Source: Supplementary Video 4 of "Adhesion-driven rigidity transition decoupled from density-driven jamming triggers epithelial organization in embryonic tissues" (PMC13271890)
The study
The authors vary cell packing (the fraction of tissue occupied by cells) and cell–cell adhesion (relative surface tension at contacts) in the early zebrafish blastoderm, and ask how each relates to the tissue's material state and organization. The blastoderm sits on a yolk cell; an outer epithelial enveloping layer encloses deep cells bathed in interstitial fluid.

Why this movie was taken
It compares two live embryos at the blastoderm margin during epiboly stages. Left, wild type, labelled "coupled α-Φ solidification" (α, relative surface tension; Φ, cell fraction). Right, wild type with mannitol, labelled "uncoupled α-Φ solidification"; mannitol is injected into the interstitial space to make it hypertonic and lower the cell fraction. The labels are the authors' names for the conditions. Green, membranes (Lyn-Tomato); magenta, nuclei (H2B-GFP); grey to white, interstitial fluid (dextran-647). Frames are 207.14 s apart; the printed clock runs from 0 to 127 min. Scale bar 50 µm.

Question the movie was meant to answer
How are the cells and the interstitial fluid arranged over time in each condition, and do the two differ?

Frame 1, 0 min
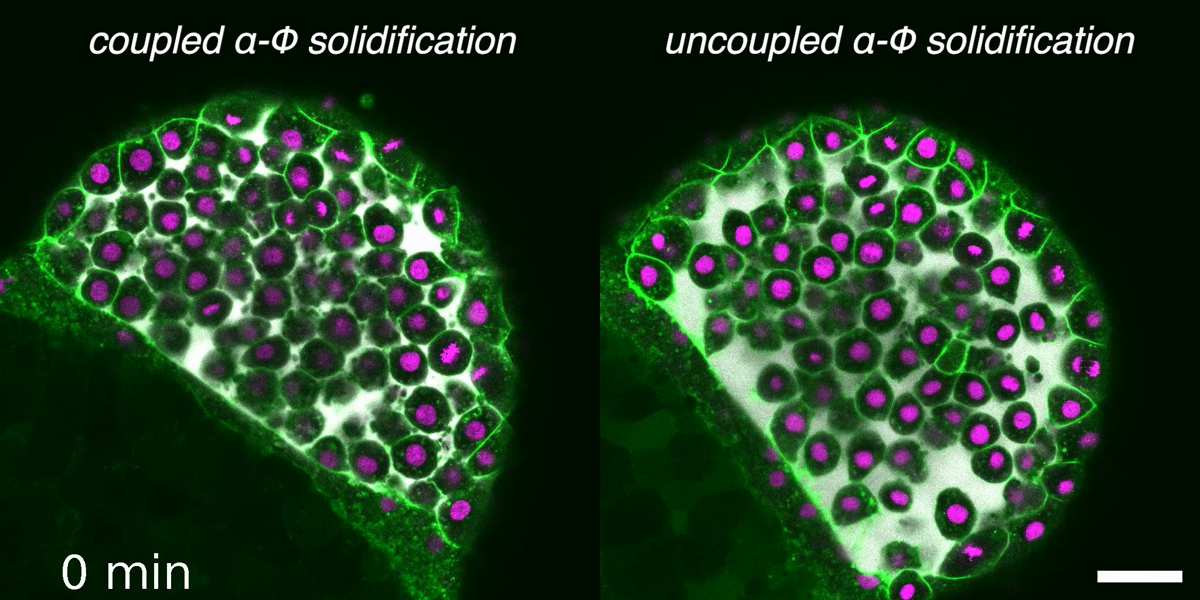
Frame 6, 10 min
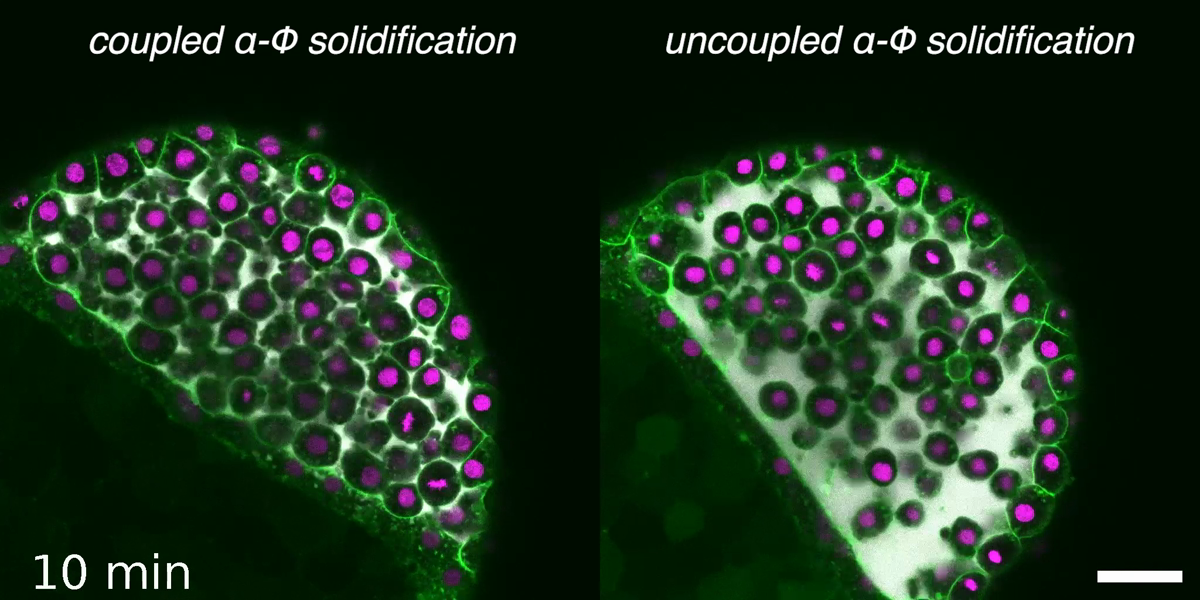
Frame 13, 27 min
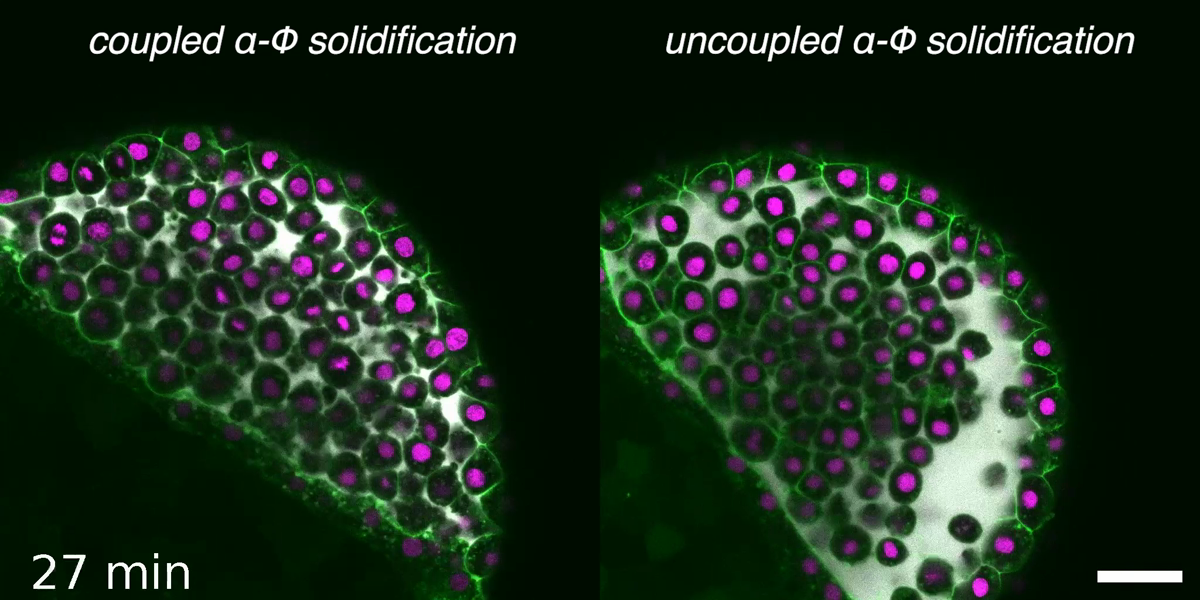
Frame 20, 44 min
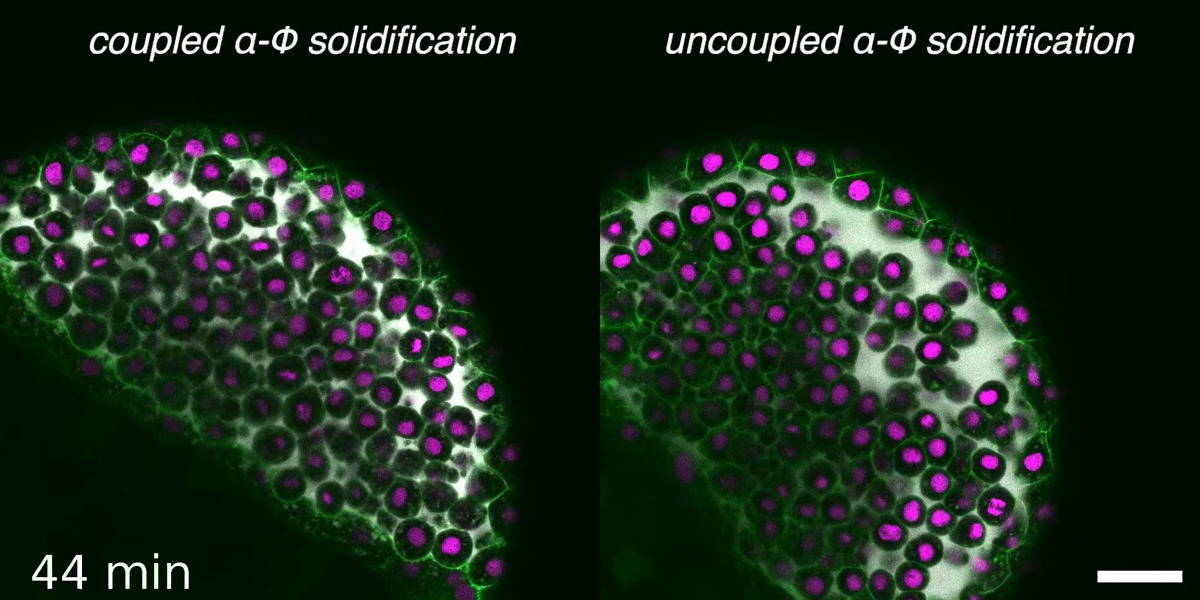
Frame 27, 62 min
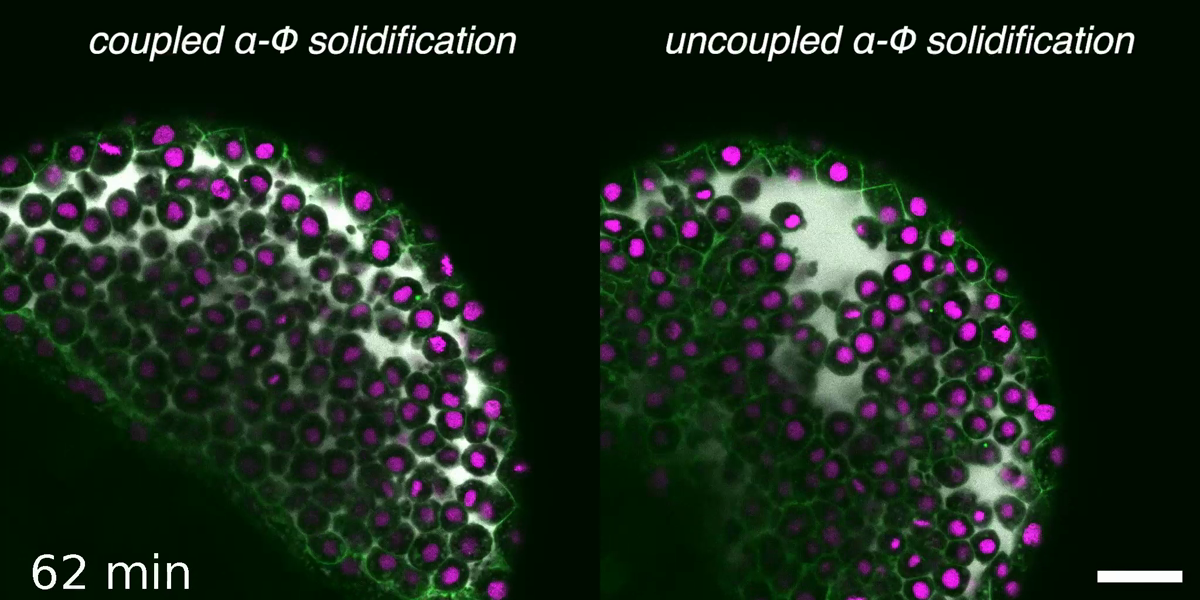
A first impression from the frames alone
Dispersed deep cells compact locally although abundant fluid keeps overall packing low. Seen: mostly rounded cells scattered in dextran at 0-10 min gather by 27 min into a mass with flattened, polygonal contacts, while a broad cell-poor pocket stays open; by 44 min the mass reaches the margin. Inference: adhesion can act without tissue-wide crowding, so cells and fluid demix and local packing rises while global packing stays low. Wild type stays comparatively uniform over the same interval. The onset looks switch-like, within about 15 min, and may follow a developmental schedule for adhesion that does not depend on cell fraction. Depth dimming and cells entering the plane are alternatives.

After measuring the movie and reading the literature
Cells clump while fluid gathers into pockets
In one zebrafish embryo given extra fluid between its cells, fluid disappears from part of the inner cell mass within about 15-20 minutes while a fluid pocket stays open beside it, a behaviour the source paper already reports for this movie.

The tests that would decide the reader's mechanism come first, because they are missing or went against it. Contact angle, a 3D volume and an adhesion-reduced mannitol embryo are not available. Contact number, which I could count, does not rise steadily once depth dimming is corrected: dextran-free neighbour pairs are 19/51 at 10 minutes, 28/83 at 27.6, 42/76 at 31 and 69/168 at 45. Without correction they do rise, from 27/51 to 64/76 and 135/168. Flattened contacts are visible in enlarged frames, but as a count they are not established.

What is seen, in one mannitol embryo against one wild type, is that cells and fluid separate. Inner cells that sit apart in bright fluid at 10 minutes lie in a largely fluid-free region by 31 minutes, beside a pocket that stays bright. The driest tenth of 30-µm tiles falls from 16% fluid to below 1% between 14 and 31 minutes (22% to 8% after depth correction). The wettest tiles stay above 80%, and wild type shows no such fall.

Some of the wording must narrow. Fluid in the section halves by 45 minutes, ending below wild type, so overall packing does not stay low throughout. Nuclei linked from frame to frame spread slightly rather than gather, and of pairs followed from 10 to 27.6 minutes only 3 of 8 came closer, with just 12 of 37 nuclei followable. Movement of cells or fluid across the section is therefore a serious contributor. The change is a ramp, with a rebound in mean local dextran at 34.5 minutes, not a demonstrated switch.

Adhesion as the cause, and a developmental schedule, are untested in this movie. The paper supplies the support for adhesion: mannitol margins have low relative surface tension at critical or lower cell fraction, and 17/25 Lsr-morphant explants form no lumen against 5/19 controls, although only 3/17 Marveld2a explants fail outright. Two of four other movies show large pockets, in uncoupled tissue; the wild-type embryo and the Lsr explant do not.

The paper states the result itself, citing this video: fluid is locally excluded between cells and, in the uncoupled case, gathers into pockets that coalesce. Extended Data Figs 5 and 7 show mannitol margins as compact tissue around such pockets. Earlier work opened here tied adhesion and connectivity to rigidity in this tissue and osmolarity to surface tension. What remains is one embryo's local fluid time course, which is a detail of a published finding.

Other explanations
A) Plane shift or cells entering the section during doming/epiboly: contributor 0.5, sole cause 0.25. For: positive strain, 15-29% unlinked interior nuclei per step to 31 min (later up to 57%), only 12/37 nuclei followable, yolk edge moving, section fluid halving. Against: wild type has 13-41% unlinked without the effect; enlarged contacts seem to tighten within a few frames.
B) Depth dimming: sole cause 0.1, but it clearly inflates the effect. For: correction removes most of the contact rise; wild type's raw 10th percentile also reaches zero by 83 min with no corrected change. Against: corrected fluid loss remains; interior nuclei dim 7% while dextran drops 37% (10-31 min). The brightness proxy saturates and may over- or under-correct.
C) Fluid resorption/osmotic recovery: 0.15. For: section fluid 0.42 to 0.20. Against: section fluid is higher again, about 0.25-0.30, at 72-124 min and loss is patchy.
D) Division: contributor 0.1; wild-type nuclear density rises too.

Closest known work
Nearest: PMC13271890 (source, opened): the same movie, the same fluid exclusion and pockets, the same adhesion-without-crowding account. Left as new: only a minute-scale local fluid curve in one embryo. PMC8055543 (opened, passages): same tissue, connectivity and adhesion set rigidity, about 1 h thickening; no mannitol in the passages read. PMC5450835 (opened, passages): interstitial osmolarity, including mannitol in explant medium, changes germ-layer surface tension, and an animal-cap explant has a fluid lumen; topic is cell segregation. PMC8445475, PMC10656516 (abstracts only, not opened): lumen coarsening theory and hydraulic contact remodelling in vesicles.

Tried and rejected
Depth-corrected contact and triangle counts: no steady rise, so contact gain is not claimed. Multi-step tracking: too few nuclei survive. Membrane/(membrane+dextran) along internuclear lines went against contact gain (mannitol fraction above 0.5: 0.38 at 10 min to 0.20 at 27.6), but membrane signal fell by nearly half in both embryos, so it is confounded. Dextran/nucleus ratio: 0.185 to 0.127 by 31 min, then 0.209 at 34.5; noisy. Neighbours within 30 µm: no clear difference between conditions. Nuclear density in the fluid-poor zone barely above the rest (1.76-1.87 versus 1.50-1.59 per 1,000 µm², 27.6-31 min). Strict step: worse than a line. Whole-section strain including EVL: replaced by interior strain. My first version said tricellular-junction morphants largely fail to form lumens and that wild type stayed at 0.22-0.24; both were too strong and are corrected.

